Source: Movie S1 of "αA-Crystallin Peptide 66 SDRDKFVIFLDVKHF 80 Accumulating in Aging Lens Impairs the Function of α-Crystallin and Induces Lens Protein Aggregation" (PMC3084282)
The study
The authors work with αA-(66-80), a 15-residue fragment of the eye lens protein αA-crystallin found in human lenses, and test in vitro how the synthetic peptide affects lens crystallins.

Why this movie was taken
It is a time-lapse version of a fluorescence assay in a cell-free protein mixture; there are no cells or tissue. α-Crystallin (probably bovine; not stated for this assay) was incubated overnight at 37°C with αA-(66-80), and the aggregate was collected. αB-crystallin carrying a single cysteine (T162C) labelled with Alexa Fluor 488 was then added, and an aliquot was placed in a welled glass slide on an Olympus IX70 inverted microscope. Only the added αB-crystallin is labelled, so brightness should report where it is; the yellow display colour is not explained. Single panel, no control alongside. Methods give one image per minute for 5 h, but the file has about 154 distinct frames, so the time between frames and the span shown are uncertain. No clock or scale bar; magnification not stated.

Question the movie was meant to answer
How is the labelled αB-crystallin distributed in the mixture, and does this change over time?

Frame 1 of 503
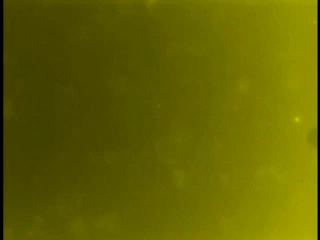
ΑB-crystallin is a small heat-shock protein that, with αA-crystallin, forms large, polydisperse oligomers in the lens. From other work, these oligomers exchange subunits and hold partly unfolded proteins in solution, helping keep the lens clear. The peptide αA-(66-80) overlaps the part of αA implicated in binding unfolded clients, so it could plausibly associate with crystallins and disturb that solubility. Here α-crystallin and peptide have already formed an unlabelled aggregate, and fresh Alexa 488-αB-crystallin has been added as the reporter. The experiment asks whether αB stays dissolved or is recruited to the aggregate, through direct binding, subunit exchange or co-aggregation.

At this first time point most of the labelled αB-crystallin appears to be still dispersed, giving a diffuse glow with little structure. The broad brightness gradient across the field probably reflects uneven illumination or sample depth, so it should not be read as a protein gradient. A few faint, hazy patches may be aggregates that already carry some label but lie out of focus, and one compact bright spot suggests a small particle rich in αB. Without a peptide-free control, these could also be clumps present in the labelled stock.

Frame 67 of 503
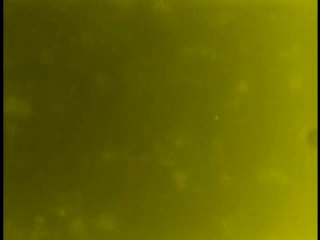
Labelled αB-crystallin seems to be starting to concentrate on aggregates, though most of it still appears dispersed in the background glow. Several hazy patches keep their places and become slightly more distinct, new faint ones emerge, and a small bright punctum appears among the lower group. Stationary patches gaining contrast would fit αB binding to, or exchanging subunits into, the preformed α-crystallin–peptide aggregate, which is itself unlabelled and would show only as it takes up αB. Aggregates settling into focus could look the same, and the gain is small.

Not every change is recruitment. The patch at the left margin enlarges early partly because it drifts into view, then stays put and brightens slightly. The compact bright particle moves out of the field, and a smaller speck shifts the same way, so these are free-floating αB-rich particles carried by flow, apparently not attached to the stationary aggregates.

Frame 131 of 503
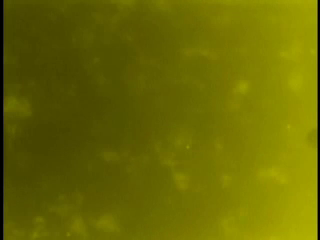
Labelled αB-crystallin keeps accumulating on the stationary aggregates, and the gain is now clearer than before. The patch at the left margin, the central clump and several on the right brighten gradually without moving or visibly growing, while fainter ones emerge between them. This fits αB filling in material that was already there, by binding or by swapping subunits with its α-crystallin, rather than building new aggregates. The surrounding glow remains strong, so much of the αB is probably still dissolved. Patch outlines also sharpen somewhat, so settling or focus drift could contribute.

The small αB-rich specks behave differently. They wander separately, one rightward and another leftward, which weakens my earlier idea of a single flow and suggests Brownian motion or local currents. The punctum among the lower group is no longer where it was; a speck then holds its place slightly lower for much of the interval, perhaps stuck to an aggregate or the glass.

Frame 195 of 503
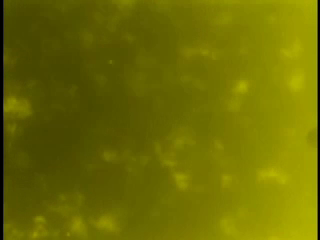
Labelled αB-crystallin continues to load onto the aggregates, gradually but faster than before. The patch at the left margin, the lower clumps and those on the right brighten together in fixed positions with nearly constant outlines, while fainter patches become visible between them. The marginal patch fills unevenly, its upper part becoming brightest, perhaps because the aggregate is thicker there or offers more binding sites. In other work, αB oligomers exchange about a fifth of their subunits in 2 h at 37°C and almost none at 10°C (PMC4933968), so slow uptake could fit exchange, but simple exchange should be fastest at the start. A rising rate hints that loaded material takes up more αB, or that protein is penetrating dense aggregate. The surrounding glow rises by several percent instead of falling, probably through out-of-focus haze from labelled material, so depletion of dissolved αB cannot be judged.

One αB-rich speck near the lower-left clumps stays put and similarly compact while its neighbours brighten, which makes a large focus change less likely. Another at upper left drifts a short way and stops by about frame 150, probably sticking to the glass or to faint aggregate. Others still wander near the central clump without visibly enlarging it.

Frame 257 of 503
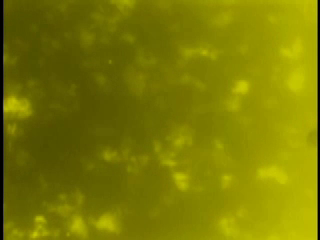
Labelled αB-crystallin is loading onto the stationary aggregates faster, roughly twice as fast on the brighter deposits as in the previous interval, with no sign yet of saturation. The established deposits brighten in place, and fainter material between the central clump and its left-hand neighbour and across the upper left becomes visible. Because these parts keep their positions and shapes, αB is probably revealing a loose, pre-existing α-crystallin–peptide deposit rather than building new clumps. Uptake onto a fixed number of sites should slow as they fill, so the quickening suggests cooperative uptake or co-aggregation within the deposit, though a non-linear display could exaggerate it.

The two stuck αB-rich specks, at upper left and among the lower-left clumps, keep almost the same contrast against their surroundings. They show no obvious bleaching, may have few free sites, and argue against brighter illumination as the explanation for the deposits' gain. The background rises by about 5%, and the whole field also flickers by a similar amount in short steps, so single-frame changes of that size should not be read as uptake. Dissolved αB shows no visible depletion, leaving a possible reservoir for further binding or subunit exchange.

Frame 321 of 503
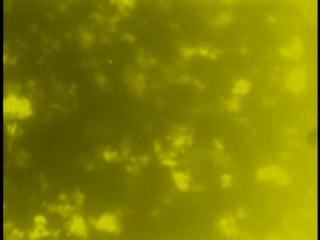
ΑB-crystallin is still loading onto the same fixed aggregates, faster than in any earlier interval. The clumps at lower left, centre and left margin brighten in place, and faint material beside them, including a thin strand below the marginal patch, becomes easier to see. The darkest areas between deposits barely change, so brighter illumination is an unlikely explanation. The stuck speck at upper left gains only slightly, which again suggests that most of the gain belongs to the aggregates.

The marginal patch now looks evenly bright, and some right-hand deposits look flatter and slightly broader. The brightest areas are reaching the display limit, so this plateau and spread do not prove that sites are full or that the aggregate has grown. Dimmer deposits that are not clipped double in contrast or nearly so without spreading, so uptake continues by binding, subunit exchange or co-aggregation inside existing material. One αB-rich speck wanders in from the right of the central clump, crosses its open middle, and lodges at the lower edge of the clump's upper part by about frame 305, where it stays. Capture of small particles therefore adds some αB, but clumps that no speck visibly reaches brighten too, so most is probably arriving as dissolved protein or particles too small to see.

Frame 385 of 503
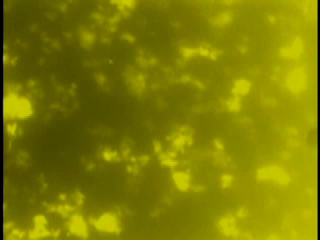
Labelled αB-crystallin is still moving onto the fixed aggregates, while the glow between them stops rising and, in the darkest gap, falls by a few percent. Most of the visible darkening at the end of this interval comes as one abrupt step of about 5% across the whole field, which is an illumination or exposure flicker and not αB leaving solution. The small fall that remains in the gap between the marginal patch and the central clump could reflect uptake from the dissolved pool, less out-of-focus haze or slight bleaching, and is too small to count as depletion. Deposits that are not clipped still gain strongly against this flat background, so the uptake does not come from brighter light. Binding, subunit exchange and co-aggregation all remain possible.

Fainter material, such as the wisps right of the marginal patch and the network at upper left, gains clearly and keeps its layout, so αB is still labelling existing deposits. The largest lower-left clumps and the marginal patch look uniformly bright, at the display limit, so their true loading cannot be judged. The stuck upper-left speck remains in place without a comparable gain, and the speck that lodged on the central clump also stays where it was.

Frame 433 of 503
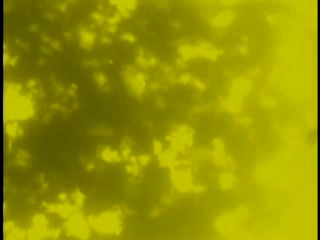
The αB-crystallin keeps loading onto the same aggregates, and the evidence comes from the dimmer deposits that are not yet clipped. The wisps beside the marginal patch, the fine network at upper left and other faint patches gain roughly a third in contrast without changing layout, far more than the solution around them. Their rate shows no slowing, so continued binding, subunit exchange or co-aggregation is likely.

Brightness also rises almost everywhere, including the dark solution between the marginal patch and the central clump. Part of this is recovery from the whole-field dip at the start, and the sharp final jump, which arrives everywhere at once, is another flicker of illumination or exposure. A smaller rise, several percent in the gaps, is already present before that jump and may be out-of-focus haze from increasingly labelled material, a lasting change in illumination, or evaporation concentrating the sample. The slight dimming of the darkest gap has therefore not lasted, and it should not be taken as depletion of dissolved αB. Deposits on the right seem to swell and merge into the glow, but this is mainly display saturation rather than aggregate growth or fusion.

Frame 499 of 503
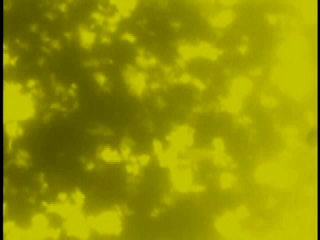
The αB-crystallin is now concentrated on the same fixed aggregates, with a bright glow between them that is a mixture of dissolved protein and haze. The sharp jump described last time reverses within a few images, and the right-hand deposits briefly separate from their surroundings again. Protein bound to aggregate would not be expected to leave everywhere so abruptly, so that part was an illumination or exposure fluctuation. Beneath it, however, the slower rise does not reverse: most of the solution between deposits continues to brighten, the right-hand deposits merge into the glow again, and shortly before the end of the interval another flicker makes the field as bright as at the earlier peak. Only the darkest gap is nearly level.

The wisps beside the marginal patch and the faint patches at upper left slowly gain contrast in place, by roughly a quarter. This fits continued binding, subunit exchange or co-aggregation within existing α-crystallin–peptide material, with no clear plateau, although the largest deposits are too saturated to judge. The stuck upper-left speck still shows no comparable gain, so neither bleaching nor brighter light explains the pattern. Overall the movie supports gradual recruitment of αB, but without a peptide-free control it cannot show that the peptide causes it.

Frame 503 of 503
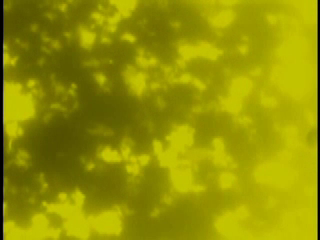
The labelled αB-crystallin does not visibly redistribute in these last few frames. It stays concentrated on the same fixed deposits, the wisps beside the marginal patch and the fine network at upper left keep their layout, and the stuck upper-left speck holds its place. Small brightness differences in the right-hand glow are no larger than frame-to-frame flicker.

This stillness does not show that uptake has finished. The interval is very short compared with the slow loading seen earlier, and a balanced exchange, with labelled subunits entering and leaving at equal rates, would also look unchanged. The deposits do appear stable, with none dispersing or merging as the movie ends. Whether αB is held by the peptide, by α-crystallin subunits or by both cannot be told from this one label.

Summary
ΑB-crystallin is a small heat-shock protein whose oligomers, in other work, exchange subunits and hold unfolded proteins in solution. Here labelled αB meets a preformed, unlabelled α-crystallin–peptide aggregate. At frame 1 the label is mostly a diffuse glow with a few hazy patches. By frame 131 αB is concentrating on patches that stay in place, and by frame 321 clumps at the left margin, centre and lower left are bright, with fainter wisps and a fine network between them. The layout hardly changes, so αB is probably loading onto existing material, and the loading speeds up until the brightest deposits clip. Small αB-rich specks drift or stick, and one lodges on the central clump by about frame 305. The whole field flickers by about 5–7% throughout; the jump at frame 433 is one such flicker, on top of a slower rise in the glow that lasts to the end. At frame 503 the deposits remain and show no dispersal. The labelled frames give order only: at one image per minute, the 154–159 distinct frames would span about 2.5 h, but the stated run is 5 h.

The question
The movie answers the question clearly for distribution and only partly for mechanism. Labelled αB-crystallin starts mostly dispersed (frame 1) and becomes strongly enriched on stationary deposits (frames 131 and 321), which persist to frame 503. Unclipped clumps gain several-fold over their surroundings, while the solution between deposits brightens only about 20–40%, so brighter illumination alone is an unlikely cause. Settling or focus drift may add to the early sharpening. The movie does not show how much αB leaves solution: the glow between deposits rises overall, probably with out-of-focus haze, and late clipping hides loading of the largest deposits and makes them look broader. In other work the peptide binds α-crystallin and attracts more crystallin into larger aggregates (PMC5287387), which this movie fits, but without a peptide-free control it cannot show that αA-(66-80) causes the recruitment.

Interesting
1. Deposits load αB in fixed positions at a rising rate (frames 131–385, in deposits not yet clipped). Subunit exchange alone should start fastest; Alexa-labelled αB T162C exchanges at about 5×10⁻⁵ per second at 37°C (PMC2568893), a half-time near 4 h. Acceleration may mean cooperative co-aggregation, or slow penetration; I am fairly confident of the pattern, less so of its cause, because the display may not be linear. Calibrated imaging at several αB concentrations, and photobleaching one deposit, would separate these.

2. The stuck upper-left speck gains only about a fifth in contrast while nearby deposits gain several-fold (frames 195–503). It may be a self-aggregate of labelled αB with few free sites; it also suggests little bleaching, unless uptake offsets it. Confidence is low, with so few specks. Imaging labelled αB alone and adding αB in a second colour would test this.

3. One αB-rich speck crosses toward the central clump and stays there from about frame 305. Aggregates may capture small particles as well as dissolved αB, though one event cannot show how much this contributes, and it could have stuck to the glass. Faster, unsaturated confocal imaging with and without peptide would count such captures.

